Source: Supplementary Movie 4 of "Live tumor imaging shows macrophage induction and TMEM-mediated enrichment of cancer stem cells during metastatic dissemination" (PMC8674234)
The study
The authors use intravital multiphoton microscopy in anaesthetised mice carrying orthotopic mammary tumours grown from human MDA-MB-231 breast cancer cells, imaged through a mammary window. They compare the behaviour of cancer stem cells and non-stem cancer cells in the living tumour.

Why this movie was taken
It is part of the description of single-cell behaviour in untreated tumours. All tumour cells carry tdTomato (red, volume marker). The SORE6>GFP sensor (destabilised GFP, green) reports Sox2/Oct4-type transcription factor activity, so a sensor-positive (SORE6+) stem cell looks yellow. Blood vessel is grey; the bright white band at the top left is not identified in the text. Left: wider field with a boxed region; middle: enlargement of the box; right: the same region apparently after an edge filter (inferred from related movies). The clock runs from 00:00:00 to 02:48:00, read as h:min:s, over 49 frames, about 3.5 min apart. No scale bar is visible.

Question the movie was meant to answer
How, if at all, do the outline and position of a sensor-positive tumour cell next to a blood vessel change over time, and where on the cell?

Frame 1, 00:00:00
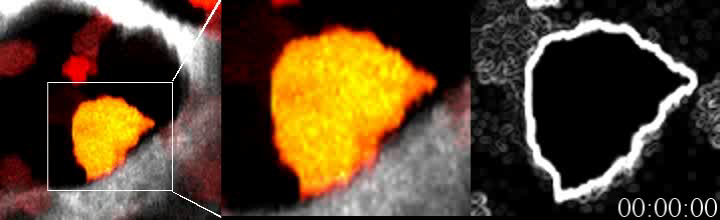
A human breast cancer cell sits against a blood vessel in a living mouse mammary tumour, with Sox2/Oct4-type transcription switched on. Its tdTomato fills the cytoplasm and shows its shape, while the strong destabilised GFP signal reports recent sensor activity, because this GFP is degraded quickly and must be continually remade. The nearby tumour cells show tdTomato without obvious GFP, so they are probably non-stem cells, though most are dim and may lie partly out of the optical plane. The bright band arching over the group runs into the vessel at the side, so it is probably another part of the same vessel network rather than a separate tissue.

In other work, tumour cells move through tissue by pushing out actin-driven protrusions, gripping matrix and contracting behind. They can crawl along fibres, or stay in place and extend protrusions that degrade matrix, sometimes toward vessels. The movie will test whether this cell travels or reshapes only part of its edge.

At the start the cell is compact and roughly triangular, about 27 µm across (estimated from a scaled reconstruction of apparently the same cell), with a smooth, rounded side away from the vessel. It tapers to one point near the vessel wall and to a second corner that appears to touch it, with a thin gap along part of the flank between. These points may be protrusions or adhesions, but one frame cannot show whether they are active.

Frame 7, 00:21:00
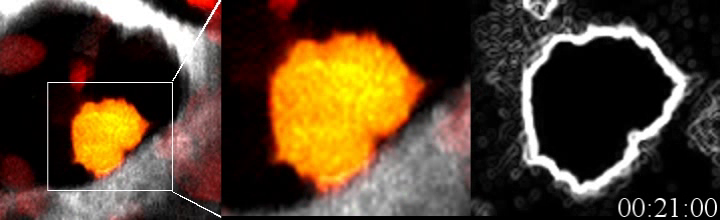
The stem cell is reshaping its edge while its body stays in place, so it is not yet travelling. The flank away from the vessel hardly moves, but the pointed tip near the wall shortens by roughly 1–2 µm over about 20 minutes, narrowing to a small nub before ending blunter. This supports a retractile protrusion rather than a fixed corner, probably drawn in as actin disassembles and myosin pulls on the cortex.

The corner touching the vessel also changes: its lowest point shifts along the wall toward the retracting tip and becomes rounder, and a small spike appears on the side left behind. Between tip and contact, the vessel-facing flank keeps a shallow notch that was already there at the start. It is easier to see as the tip beside it shortens, but its outer edge ends no deeper, so nothing yet shows that membrane is being pulled in. The opposite upper edge becomes scalloped with low bumps, so activity is not confined to the vessel side. A slight focus shift could contribute, since a nearby tdTomato-positive fragment dims.

GFP stays strong, so the sensor remains on during the reshaping.

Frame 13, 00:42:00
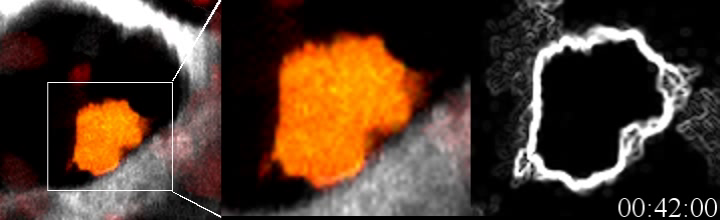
The stem cell keeps remodelling local parts of its edge without moving off. The spike beside the vessel contact lengthens within about 7 minutes, then its bright part shortens, leaving a dim tdTomato-visible foot by 42 minutes. This is probably a short actin-driven extension that partly withdraws or thins. The flank above it straightens, as expected if the cortex is pulled taut toward a held corner.

The tip near the wall shrinks, sharpens again, and ends with a broader, dim fringe, so this site does more than retract once. Between tip and contact, the bright cytoplasm draws back sharply in the last 3.5 minutes and seems to open a deep notch. Dim tdTomato still fills most of that space, however, and the cell's outermost edge there has not deepened, so a thin margin of cytoplasm fading from view fits better than membrane pulled inward.

GFP falls by about 30%, mainly after 28 minutes, but tdTomato in the neighbouring cells falls by roughly as much or more over the same minutes. The stem cell's own tdTomato is at the display limit and cannot serve as a reference. The dimming is therefore probably optical, such as a depth shift, and gives no evidence that sensor activity is dropping.

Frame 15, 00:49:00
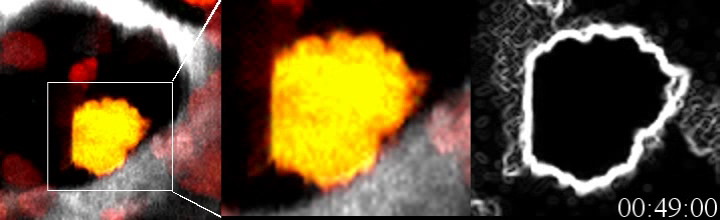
The stem cell stays in place against the vessel, and the thin margins that had faded brighten again within 3.5 minutes. The apparent notch between tip and contact is now a shallow dent filled with bright signal, but the outermost tdTomato edge there has hardly moved, so this step does not show cytoplasm flowing back or contraction relaxing. GFP rises by about two thirds and neighbouring tdTomato-positive cells roughly double in brightness in the same step. A refocus or a change in detection probably explains this, because new GFP is unlikely to build up and mature so fast. The cell's profile grows by about 14% with the brightening, so the slight outward shift of the far flank is not secure evidence of spreading.

The tip near the wall regains a short point and keeps it, consistent with renewed actin-driven extension, although brightness exaggerates it. The foot beside the contact is reduced to a faint tdTomato trace by 49 minutes, so it has probably thinned or withdrawn even as the rest of the cell brightened. The upper edge smooths, then becomes scalloped again; small blebs are possible, but tissue motion during scanning could produce similar ripples.

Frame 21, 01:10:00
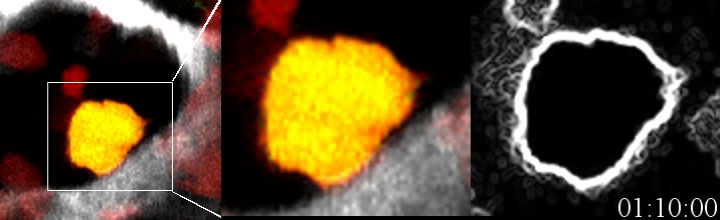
The stem cell renews its protrusion at the same site near the vessel while its body stays in place. The tip blunts by 52:30 and is lost into a rounded edge at 56:00, then a thin point returns within 3.5 minutes and persists, somewhat shorter, to 01:10. Repeated regrowth here suggests a local patch of cortex primed for actin assembly, though actin is unlabelled. The dip and recovery of GFP at 56:00 is too fast for gene regulation, so a depth shift may exaggerate the loss of the tip, but blunting began before that dip.

On the side away from the vessel, a small tdTomato-positive, GFP-negative body that had been edging closer meets or overlaps the stem cell's outline at 56:00 and stays close to it until 01:10. It is probably part of a sensor-negative tumour cell. Whether the two membranes really touch cannot be told, and the stem cell shows no obvious response there.

The corner beside the contact briefly sharpens into a spike at 52:30, then rounds off by 59:30, so this site is still active. A dim patch lies just inside the flank between tip and contact at 59:30, while the outer edge there stays nearly straight. The far flank bows outward by about 1–1.5 µm and the upper edge becomes smoother, which relaxed local tension could explain.

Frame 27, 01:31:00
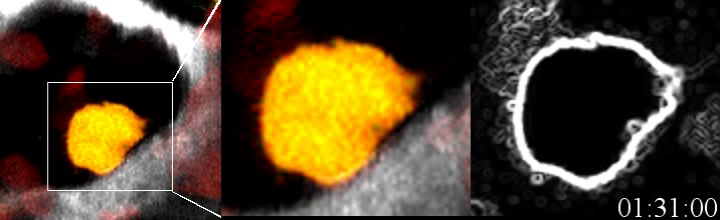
The stem cell still holds its place against the vessel, but now also pushes out a small spike from the edge facing away from it. A shallow step there at 01:10 sharpens by 01:17 and remains a leaning point until 01:27:30. Such persistence at one spot fits a short actin-driven protrusion better than scanning ripples. It looks shorter at 01:31, but GFP and a neighbouring cell's tdTomato dim in the same step, so a depth shift may exaggerate the withdrawal.

The tip near the wall keeps almost the same reach throughout, changing by well under 1 µm, while its base becomes fuzzier. Protrusion at this site is therefore held for about 20 minutes rather than cycling. A dim patch lies just inside the vessel-facing flank at 01:13:30 and again from 01:24, always in the same place, but the outermost tdTomato edge hardly moves. Thinner cytoplasm or a membrane fold there is more likely than a deep contraction. The far upper corner meanwhile rounds off, suggesting that cortex is evening out.

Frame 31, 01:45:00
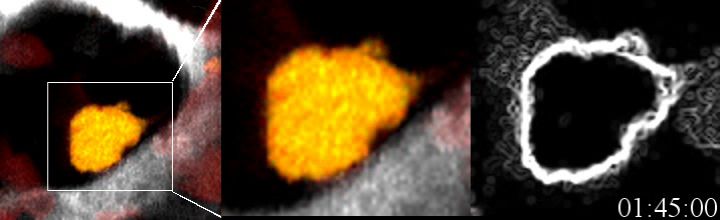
The stem cell's outline changes at several places within one 3.5-minute step while the cell remains beside the vessel. At 01:34:30 the dim patch inside the vessel-facing flank gives way to an open notch, the far flank flattens and the pointed lobe at the vessel contact pulls back by about 1 µm. A thin extension leaves the tip, and a spike appears on the edge away from the vessel, nearer the tip than the earlier bump. Neighbouring tumour cells change in the same step, one fading and another brightening, so a shift in depth probably brought a different slice of the cell into view. The step should not be read as one coordinated contraction, and the retreat at the vessel does not prove a loosened grip.

What follows within the new view is more secure. The notch stays open, with only a slight shallowing by 01:45. The faint tip extension lasts to about 01:41:30, then draws back to a blunt point with a tdTomato fringe. The spike on the opposite edge persists and becomes a rounded knob by 01:45; actin-driven extension followed by swelling or a small bleb is possible.

GFP is slightly lower at the end, too small a change to call sensor loss.

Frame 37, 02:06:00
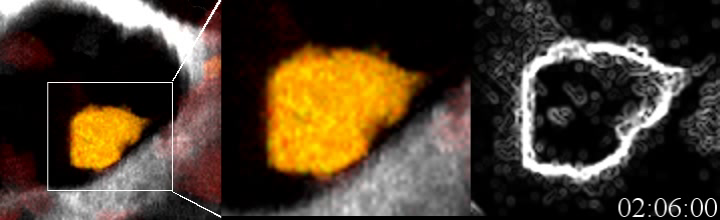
The stem cell withdraws one protrusion and sharpens another, and in this view its vessel-side edge comes away from the vessel. The knob on the edge away from the wall broadens into a low triangular bump by 02:02:30 and is nearly gone at 02:06. Having lasted nearly half an hour, it was unlikely to be a single bleb, which in other cells is usually retracted over 1–2 minutes (PMC4632591), so an actin-supported protrusion is more likely.

The tip near the wall lengthens slightly by 01:52, blunts to a dim fringe at 01:55:30, then narrows to a sharp point by 02:06 at the same site without reaching further. The vessel-facing notch stays open throughout, so whatever holds it in is lasting. The corner at the base of the far flank becomes more angular. Below it, a dark gap of about 1 µm separates cell from vessel by 02:06. The vessel is shown as an unchanging reference image, so the gap records the cell's retreat in this plane, not a measured release of adhesion.

GFP and tdTomato both dim in the last 3.5 minutes, too abruptly to be read as sensor shutdown. A faint dark spot appears inside the cell at 01:45 and recurs at nearly the same place from 01:59; a vacuole or nucleolus excluding both proteins is possible.

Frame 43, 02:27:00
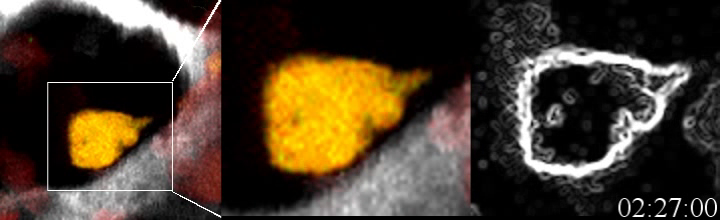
The stem cell turns its recurring tip into a slender arm running beside the vessel, mostly by drawing in the edges around it. The tip's reach changes little from 02:09:30 and grows by less than about 1 µm by 02:27. Over the same time the neighbouring edge facing away from the vessel withdraws by about 2–3 µm, and a cleft opens between the arm and a rounded lobe beneath it. Continued actin support within the arm while the surrounding cortex retracts is likely, with at most a small fresh extension.

The vessel-facing notch deepens by 02:16:30 and stays deep through 02:23:30, before partly filling with dim signal at 02:27. Local contraction is possible, but the deepening coincides with dimming of the whole cell. A small spike near the tip on the opposite edge fades by 02:20, leaving that edge straighter. The whole upper edge moves inward by about 1.5 µm and the gap at the vessel persists, so the cell's profile in this plane is still shrinking around a body that does not travel.

The dark spot, about 3 µm wide, keeps almost the same place even after brightness recovers, so it is a real region that excludes both proteins, perhaps a vacuole or nucleolus. GFP and tdTomato dim together at 02:16:30 to 02:20 and recover within 3.5 minutes, so this does not show sensor loss.

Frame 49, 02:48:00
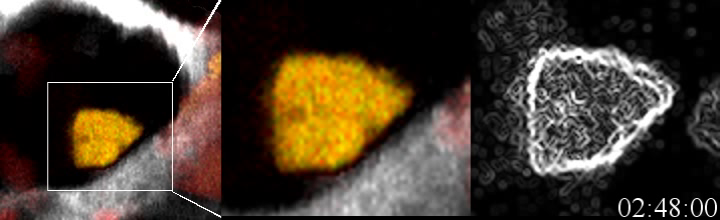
The stem cell ends the movie by losing its slender arm, still close to the same stretch of vessel after 2 h 48 min but separated from it in this plane by a gap of about 1.5 µm. The cleft beneath the arm fills with dim signal by 02:30:30, perhaps as a thin sheet of cytoplasm spreads there. The arm then becomes fainter and thinner while the lobe below stays bright, and it is gone by 02:44:30, leaving a blunt wedge. Loss of actin support with cortical retraction is likely. The arm was thinning before the final dimming, so dimming alone does not explain its loss, although the outline is also blurred in the last two frames.

The vessel-facing notch grows shallower and is nearly straight by 02:48, consistent with relaxing tension. A small dim bump sits at the far upper corner from about 02:30:30, clearest at 02:37:30, then fades as that corner recedes; the far flank finally lies slightly inward. The dark spot remains visible to at least 02:44:30.

GFP and tdTomato fall together at the end, so the late dimming is probably optical. Overall, the cell repeatedly protrudes and retracts, most persistently at the tip near the vessel. Its centre shifts by only about 2 µm in 2 h 48 min, below even the 2–15 µm/h described for slow-locomoting cells in MDA-MB-231 tumours (PMC4227649).

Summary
A human breast cancer cell with an active Sox2/Oct4 sensor stays beside one stretch of vessel for 2 h 48 min and repeatedly reshapes its edge. In other tumour cells, actin assembly drives protrusion while myosin pulls the cortex in; neither is labelled here. The tip near the wall shortens by 00:21, is lost at 00:56, regrows within 3.5 minutes, holds from about 01:10 to 01:31, is left as a slender arm by 02:27 as the edges around it retract, and is gone by 02:44:30. The vessel-facing flank carries a shallow notch. Its apparent deepening at 00:42 and filling by 00:45:30 is mainly a change in brightness; it opens clearly at 01:34:30, is deepest around 02:16:30 and is nearly straight by 02:48. The edge away from the vessel sends out bumps between about 01:10 and 02:06 while also moving inward. The profile in this plane shrinks by more than a quarter, and a gap of about 1.5 µm appears beside the vessel from about 02:06. GFP persists throughout. Its abrupt dips are shared by tdTomato in neighbouring cells, and frame-to-frame GFP changes match those of a second sensor-positive cell in a companion movie with the same clock (correlation 0.88), so they do not report sensor activity.

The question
Partly answered. The outline changes within single 3.5-minute steps, while the cell's centre shifts by only about 2 µm on a cell about 27 µm across (scale estimated from a reconstruction of apparently the same cell). The most repeated change is at the tip near the wall and the adjacent vessel-facing flank: compare 00:00, 00:56, 00:59:30, 01:34:30, 02:27 and 02:48. The largest lasting change is a slow retreat of the edge facing away from the vessel, by about 5 µm, and of the vessel-side corner, by 3–5 µm. The far flank bows out, then returns. Several places change together at 01:34:30, when neighbouring cells also change, so a depth shift probably contributes. The vessel is a single unchanging image, so contact with it over time was not recorded. One cell cannot show whether the vessel directs the activity. A sensor-positive cell away from a vessel in a companion movie also forms dynamic spikes, so a vessel is not required, while a sensor-negative cell near a vessel keeps a smooth outline; each is a single example. Matrix degradation is not reported here.

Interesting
The tip regrows from nearly the same place. A lasting patch of polarity or matrix adhesion could prime actin assembly there; cycles of extension and retraction are described for invadopodia in 3D matrix (PMC4227649). I am fairly confident of the recurrence, but not of the cause. Imaging an actin reporter with cortactin and collagen signal, then inhibiting Arp2/3, would test this; a matrix-degradation probe would test for invadopodia.

The cell's profile shrinks and a gap opens beside the vessel. In the companion 3D reconstruction the cell's footprint instead broadens and still meets the vessel, so it may be redistributing in depth rather than losing volume or letting go. Confidence is low, because the reconstruction carries no clock and focus drift could contribute. Time-stamped volumes with a vessel wall imaged at every time point would separate these.

One dark spot about 3 µm wide holds its place inside the cell late in the movie. It excludes both proteins, as a vacuole or nucleolus would, and may have been hidden earlier by saturated tdTomato. Confidence is moderate for the spot and low for its identity. A nuclear stain with a lysosome or fluid-uptake dye would tell them apart.

